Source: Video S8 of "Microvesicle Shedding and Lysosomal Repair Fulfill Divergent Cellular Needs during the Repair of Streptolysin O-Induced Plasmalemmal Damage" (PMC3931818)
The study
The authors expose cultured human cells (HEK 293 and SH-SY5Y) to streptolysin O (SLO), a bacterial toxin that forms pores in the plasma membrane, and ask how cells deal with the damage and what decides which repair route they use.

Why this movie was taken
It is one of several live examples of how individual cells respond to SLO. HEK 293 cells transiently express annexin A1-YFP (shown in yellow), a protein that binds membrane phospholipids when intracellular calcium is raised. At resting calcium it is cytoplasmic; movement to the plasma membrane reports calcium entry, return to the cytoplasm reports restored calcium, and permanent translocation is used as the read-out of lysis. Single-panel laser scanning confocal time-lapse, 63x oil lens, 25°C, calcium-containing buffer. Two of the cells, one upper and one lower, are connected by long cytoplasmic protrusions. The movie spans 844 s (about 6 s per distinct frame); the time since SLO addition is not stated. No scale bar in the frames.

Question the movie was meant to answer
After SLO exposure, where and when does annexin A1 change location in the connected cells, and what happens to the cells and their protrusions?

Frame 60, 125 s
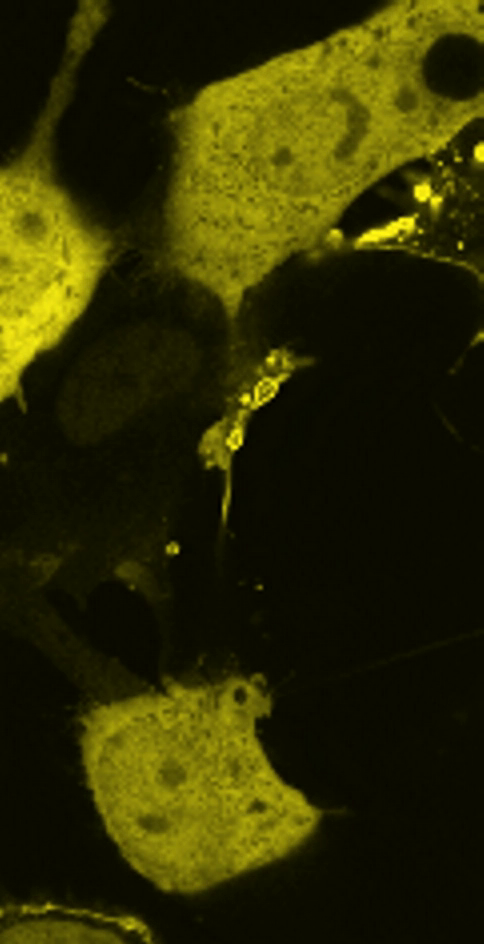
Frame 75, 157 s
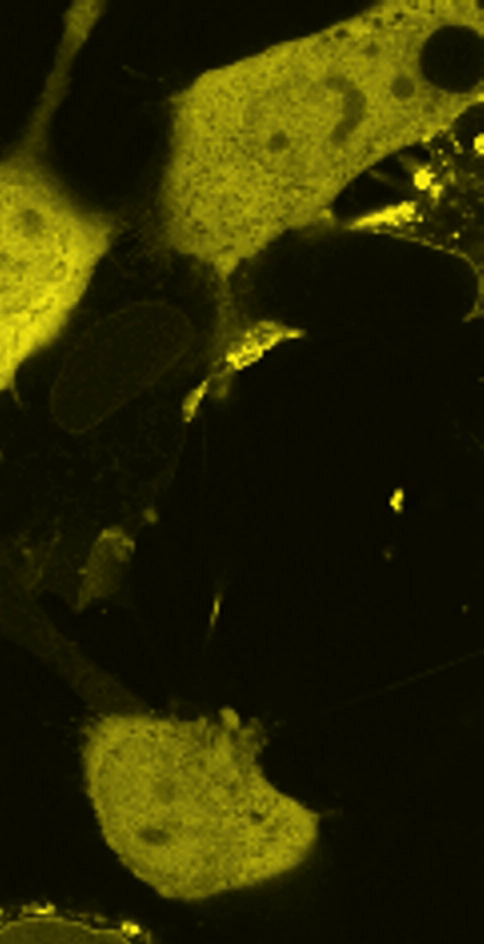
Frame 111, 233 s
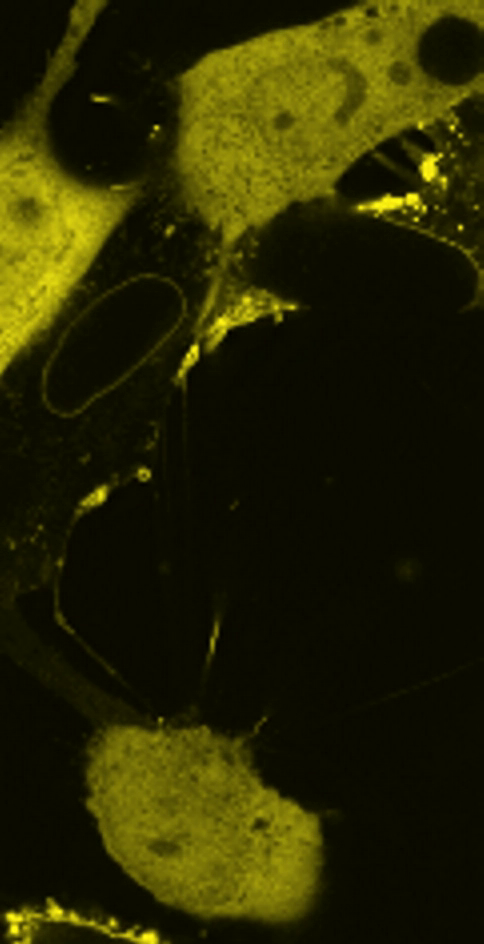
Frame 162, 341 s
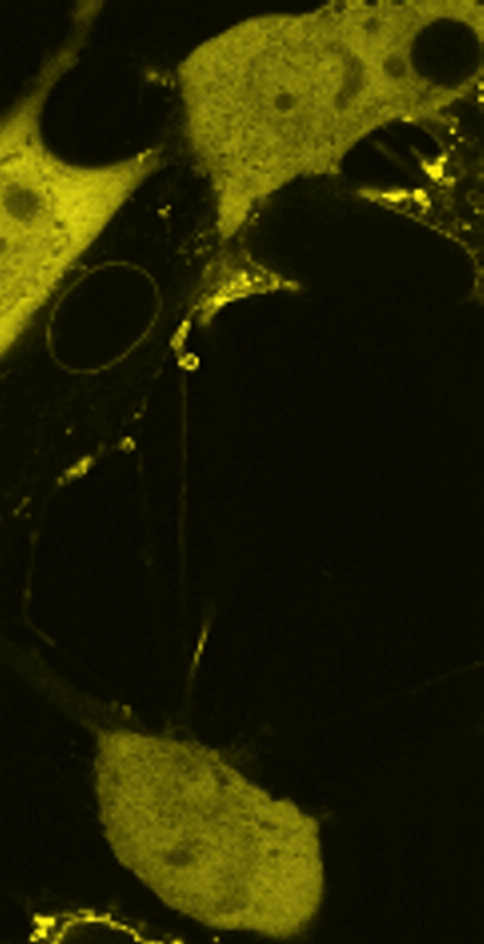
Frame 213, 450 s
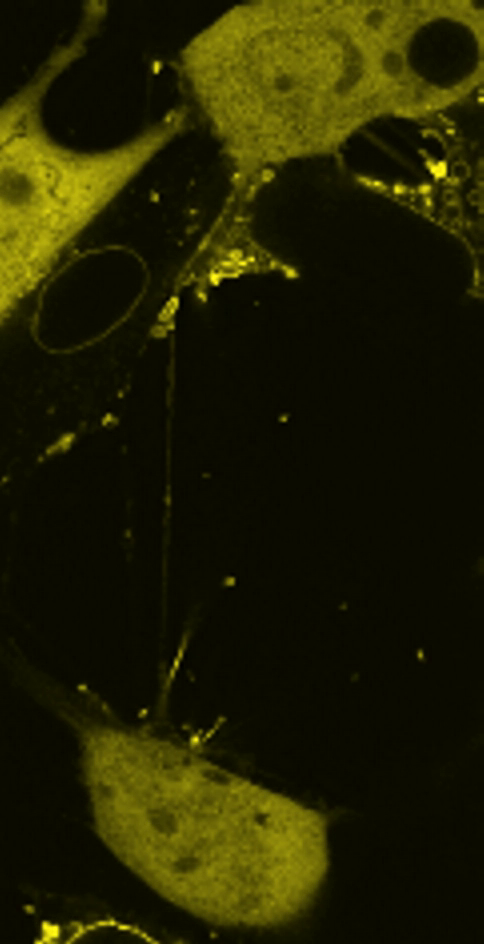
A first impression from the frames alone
After the reversible flood the stub stays brighter than the adjoining body for tens of seconds, with a fairly sharp boundary. Seen: the wedge is filled with annexin A1 at 265 s, not just outlined. It is shorter but still clearly brighter than the body at 288 s, slightly brighter at 312 s, and close to matching by 337-341 s. The 435 s flare recorded in the notes cleared within about one 6 s step. Established: a free cytosolic protein crosses a few micrometres in seconds. Inference: the slow fade means either that annexin was still bound to membrane in a thin sheet while calcium fell slowly, or that something at the stub's root slowed exchange with the body (a partial septum, gelled cytoplasm or packed organelles). A cytoplasmic diffusion barrier before any membrane closure would be a distinct way to contain damage, and could explain why the stub is later given up exactly there.

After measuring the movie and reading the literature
Bright stub is probably organelle-poor, not walled off
After a brief annexin flood, the base of one damaged cell's protrusion stayed about 20% brighter than its cell body, but most of the extra signal left within one 6-second frame while the nearby body dimmed and recovered, and a smooth lobe of a neighbouring cell is as bright without a flood, so an internal barrier is not needed, though none was tested directly.

What cannot be tested here comes first: there is no inert protein, organelle marker, calcium dye, FRAP or z-stack. What follows concerns one stub in one cell and its two floods.

At 247-266 s the root of the upper cell's protrusion floods with annexin A1, then clears. The first reader saw that the stub stays brighter than the body and suggested a diffusion barrier. The leftover is real but needs redescribing. The stub/body ratio is 1.67-1.79 during the flood, 1.29 one frame later, then 1.16-1.26 to 361 s. Most of the signal leaves within one 6.3 s interval and a shallow plateau remains. It has not matched the body at 341 s; later it drops to 0.82 as the stub thins. The edge is a ramp of roughly 2.4 um. A rim patch adds brightness at 285-298 s.

A closed root should stop the body from losing annexin to the stub and regaining it. With the body registered, mid-body signal at the 437 s flood goes 99.0, 89.4, 99.9, a dip of 10.0 against at most 3.1 in quiet frames. In the first flood the near body falls 10.5 and regains 11.2, but mid-body release (+4.6) is within quiet variation, the adjoining body had begun to recover before the stub cleared, and at 291 s the body steps down without a flood. The first event is therefore weak evidence, and its mass balance does not close. In Video S6 the body near a bleb dims and recovers in 3 of 3 bleb cycles while a neighbouring cell only declines. Exchange is the simplest reading; annexin moving onto body membrane outside the slice remains possible.

Why is the stub still bright? It is brighter yet smoother than the body: tile sd 3.7-5.5 in 5 of 5 stub tiles, 7.1 or more in 7 of 8 body tiles. A smooth lobe in the lower cell is 1.12-1.29 times its neighbour in 81 of 81 frames without a flood, though its texture is not always smoother. Brightness of a free protein is known to map accessible volume. Organelle-poor cytoplasm would therefore look brighter without a barrier; that this stub is organelle-poor is inferred.

Late release of some annexin probably adds to the first frames. The source paper, the nearest work, describes reversible annexin translocation in organelle-free protrusions and blebs; Fig 6B ends before this flood. Septin structures are in print, but nothing seen here requires one. I put a partial barrier at about 5%. FRAP across the root with an inert protein would decide.

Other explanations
Residual membrane-bound annexin with slowly falling calcium (about 15% as main cause; likely contributor at 272-298 s). For: 1.29 to 1.24 early tail and the rim patch. Against: the remainder is smooth and filled, without an outline, and nearly flat to 335 s.
Diffusion barrier, septum or gelled cytoplasm at the root (about 5%). For: tau of 207 s fits the tail as well as a line; residue after 2 of 2 floods; imperfect rebound in the first flood. Against: body dips and rebounds within a frame at 437 s; ramp rather than edge; ratio falls below 1.
Geometric neck trapping (about 4%). For: S6 bleb decays 1.68, 1.46, 1.37 over about 13 s. Against: this stub's base is wide, about 40-50 px.
Thicker stub in the optical slice or display effects (about 4%). For: no z-stack. Against: a fully filled confocal slice should not brighten with thickness (established); saturation affects only the flood peak; cadence is regular.

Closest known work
Nearest: PMC3931818 (source, opened): same reversible annexin translocation in organelle-free protrusions and blebs. Left as new: only the measured residual brightness in one stub and the coupled dimming of the body.
PMC3158749 (passages opened): equilibrium confocal brightness of a non-binding fluorescent protein used as a map of accessible volume. Same principle; no damage or annexin.
PMC11387490 (passages opened): septin/F-actin/annexin A2 knob and loop repair domains after toxin damage. A possible barrier route; no cytoplasmic barrier shown in the passages read.
PMC4262254 (abstract only): septin-dependent barrier at dendritic spine necks; no toxin damage.

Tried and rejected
Exponential fade to body level: fits 272-361 s no better than a line, and the ratio later falls to 0.82. Sharp barrier edge: it is a ramp. Body dip as global fading: the lower-cell control excludes it. First registration attempt failed on a library error, rerun in a check. In a check the near box overlaps the flaring stub at 437 s, so only the mid box is used for that event. Full mass balance for the first flood fails. High-pass CV alone is weak (nucleus 0.06); replaced by tiles. Nine literature searches found no paper reporting this stub residue or a cytoplasmic barrier in it. Correction to my first draft: it called the body's fall and return in step twice; only the second event is clearly above noise at mid-body.

